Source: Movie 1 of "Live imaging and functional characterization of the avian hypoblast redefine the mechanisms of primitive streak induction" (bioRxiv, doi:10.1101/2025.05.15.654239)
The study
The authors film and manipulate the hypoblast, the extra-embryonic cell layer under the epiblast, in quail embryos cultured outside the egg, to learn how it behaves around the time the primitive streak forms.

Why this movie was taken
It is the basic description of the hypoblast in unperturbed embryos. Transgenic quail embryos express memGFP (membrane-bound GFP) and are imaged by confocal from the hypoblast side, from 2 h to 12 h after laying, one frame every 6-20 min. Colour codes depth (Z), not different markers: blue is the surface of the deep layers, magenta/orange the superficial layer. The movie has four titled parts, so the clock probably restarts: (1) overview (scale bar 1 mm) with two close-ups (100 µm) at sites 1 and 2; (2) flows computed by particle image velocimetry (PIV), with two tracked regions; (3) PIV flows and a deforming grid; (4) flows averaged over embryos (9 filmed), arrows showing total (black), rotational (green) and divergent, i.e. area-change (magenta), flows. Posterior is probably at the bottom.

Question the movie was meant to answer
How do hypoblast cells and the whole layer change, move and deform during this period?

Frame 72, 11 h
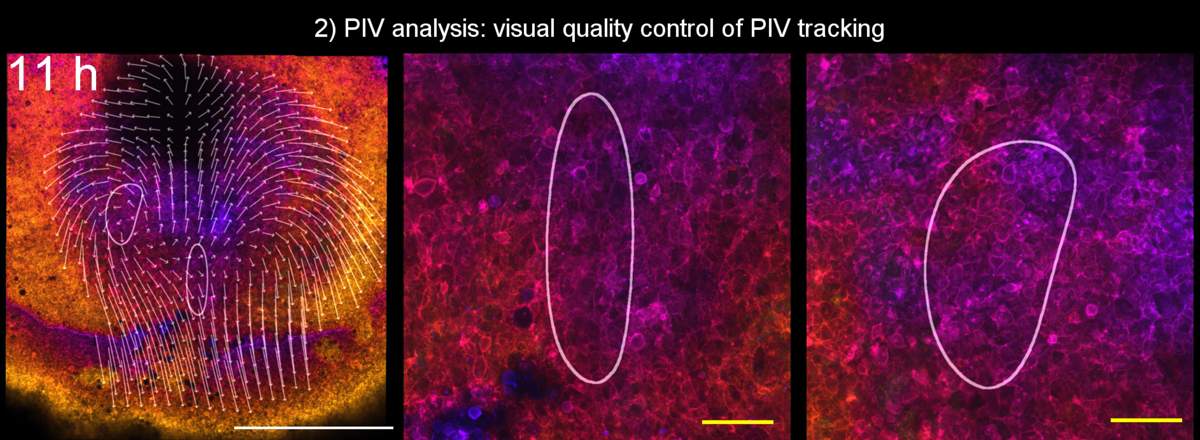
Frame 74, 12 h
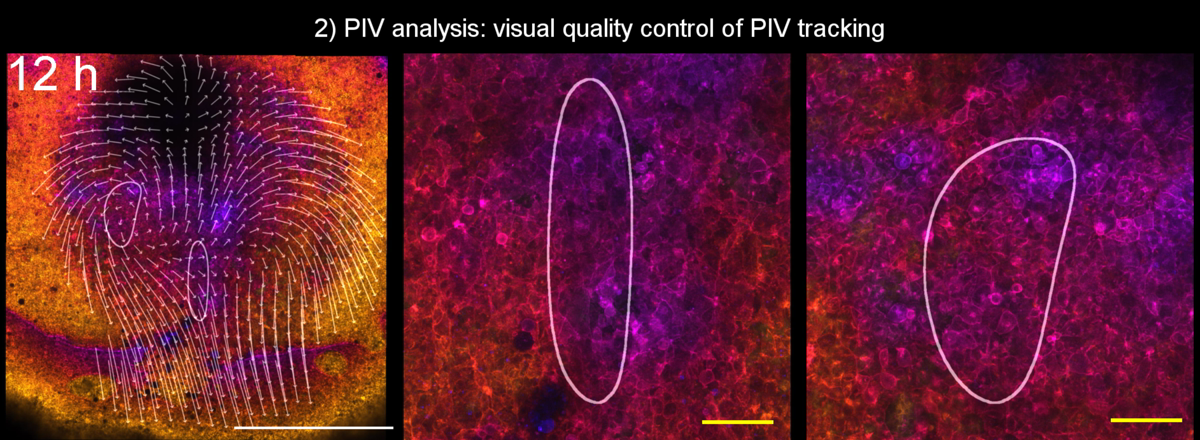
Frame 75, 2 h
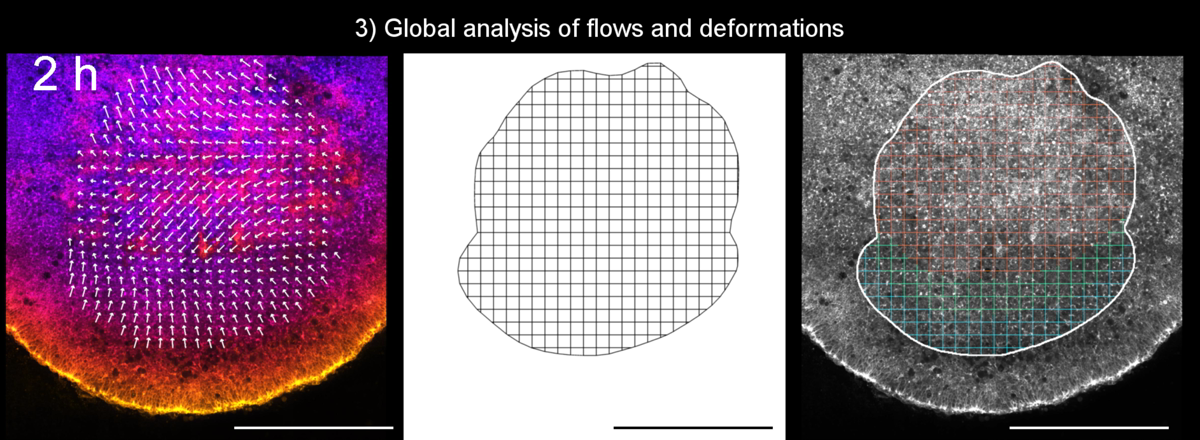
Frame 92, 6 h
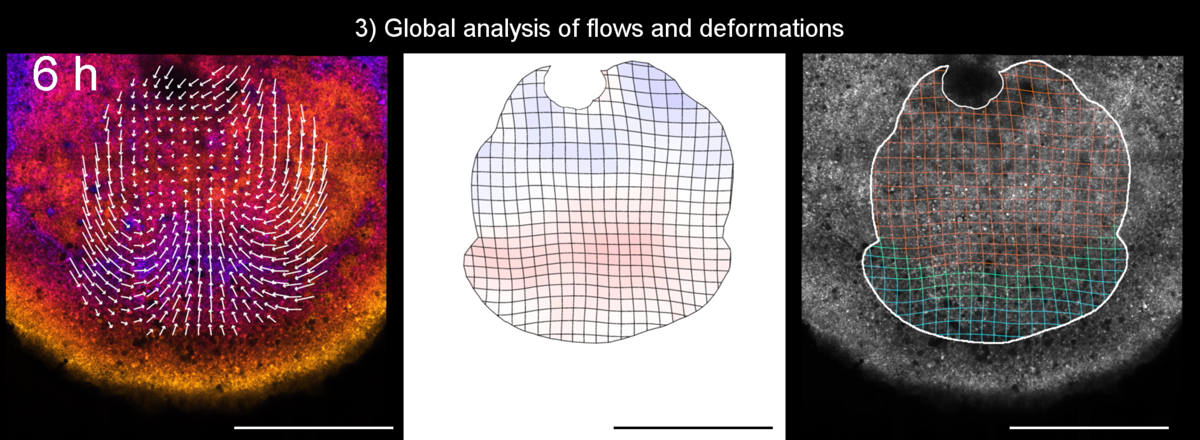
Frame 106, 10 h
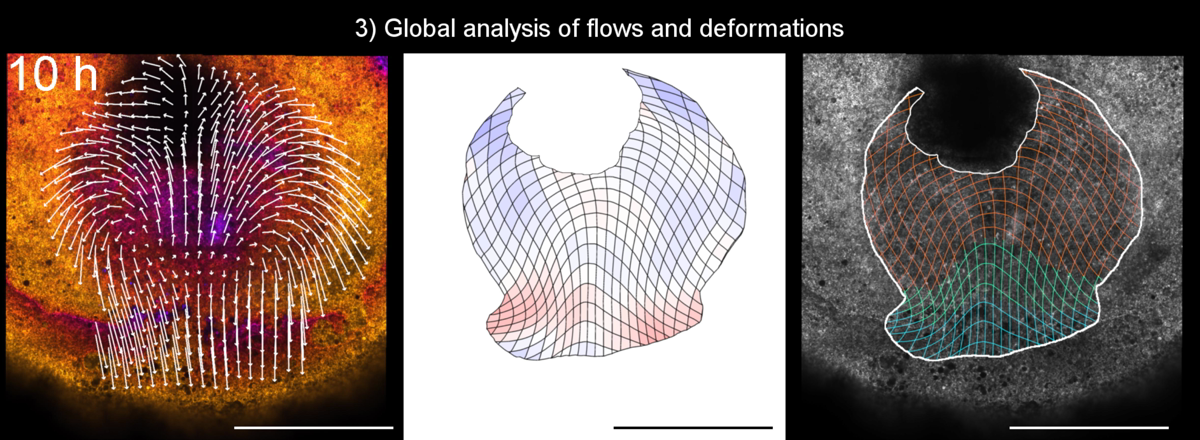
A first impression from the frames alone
Contraction starts in a narrow transverse band hours before the vortices, while anterior tissue is already spreading. Seen: by 3-4 h grid squares shrink in a band across the island/transition-zone border and enlarge further anterior, although the flow is slow and no vortices exist. Contraction later deepens toward the midline. Inference: loss of area at this border could be active hypoblast contraction, consolidation of loose islands, cells leaving the plane, or coupling to the epiblast. The vortices cannot have caused it. A matched anterior gain raises the possibility that area is passed from one territory to the other.

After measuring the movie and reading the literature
Early contraction is real but seam-distorted
In one filmed quail embryo the posterior of the hypoblast, a layer under the embryo proper, does shrink slowly a few hours before the swirling flows begin, but joins between microscope image tiles sharpen it into a straight band and exaggerate the expansion in front of it; the cause is untested and may be settling of the freshly mounted embryo.

What cannot be tested comes first: no movie measures strain in both layers of one embryo at 2-4 h, and the filter experiment starts at 7 h. The cause of any early contraction is therefore open. The strain itself is measured in one embryo, with one published average beside it.

The hypoblast is the thin layer under the avian epiblast. The first reader saw, in the grid of Movie 1, a narrow transverse band of area loss at the border of islands and transition zone, with area gain further forward, hours before the vortices. The pattern is in the grid.

The overview is a mosaic with fixed joins at y=154 and 248 px, close to the two bands. In the first frame pairs velocity steps at both. At y=248 the step is an expansion in 7/7 columns in pair 2-3 and a contraction in 7/7 in pairs 3-6; tissue should not reverse at a fixed line, a shifting tile row would. In the four lateral columns the contraction crosses its midpoint on the join. Two results limit this reading: the y=154 step is unremarkable in pairs 3-6 (rank 22 of 65), and the anterior tile expands weakly away from any join (21/28 column-pairs).

Away from the joins a contraction remains. At y=261-291, inside one tile, AP strain is negative in 23 of 28 column-pairs, against 14 of 28 further posterior. ML strain is negative in 8/8 pairs from 3 to 10. The posterior close-up shows the gradient in 4/4 pairs. The published average is AP-convergent in 5/5 early time frames, but over about a third of the disc, not a narrow band. The AP part fades after about 3.7 h.

Mechanism is inference. Settling after mounting fits the fading, the inward average flow and the early whole-field shift. Coupling to the epiblast fits the single Movie 6 control, where the posterior rim contracts from about 2-3 h and a central patch by 4-5 h. Active hypoblast contraction is not excluded at 2-4 h; junctional phospho-myosin is absent at 8 h in 3/3 embryos. The one chimera tracked early shows little AP strain.

The paper checks-6 h free of major tissue movement; Figs. 1, 2, S2, S3 and S5 give no separate 2-6 h strain. What is left is a modest early hypoblast contraction in one embryo. A single-tile film of both layers from 2 to 5 h, started after the embryo has settled, would decide it.

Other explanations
1. Wholly seam artefact (5%): against, in-tile AP strain 23/28 and ML strain 8/8 pairs. 2. Narrow straight band exactly as drawn, with area passed forward (8%): against, seam steps in 7/7 columns and a broad average; for, weak in-tile anterior expansion 21/28. Transfer of area itself is untested. 3. Active hypoblast contraction or consolidation of islands (15% for the cause): no junctional phospho-myosin in 3/3 embryos, but at 8 h only; filter only from 7 h. 4. Cells leaving the plane, or a depth change biasing the projection: not testable in this projection. 5. For the cause, settling and epiblast coupling: see best explanation; not separable with these movies.

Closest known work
Nearest opened: the source preprint 10.1101/2025.05.15.654239 (hypoblast passively follows epiblast, streak contraction from 4 h); what is left as new is only hypoblast strain at 2-3.7 h, plotted in its movie but not discussed in the passages read. PMC10699781 (opened at keyword passages): chick epiblast sickle contracts to the midline, then extends; same territory, other layer, no early hypoblast strain in those passages. Abstract only, not opened: PMC7033729 (epiblast junction tension), PMC2868022 (streak flow simulation), PMC11035624 (tile stitching).

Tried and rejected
Against my reading, kept in view: the earlier extrapolated-step test did not single out the joins (averaged step -0.53 at y=184 and -0.52 at y=238, against +0.42 at 154 and -0.29 at 248; single-pair controls up to 1.1 px), so it is replaced by the local-step test in a check, where y=154 is still unremarkable in pairs 3-6. The anterior tile expands away from the join. AP contraction does not persist in pairs 7-12. First close-up correlation was quantised. First strip search saturated in pair 1-2. Close-up NCC peaks are only about 0.45-0.55. Overview profile under the printed '2' was discarded. Movie 4 tracks after about 6 h lose many dots. Arrow tails in the average were set by a fitted lattice, so lengths are approximate.

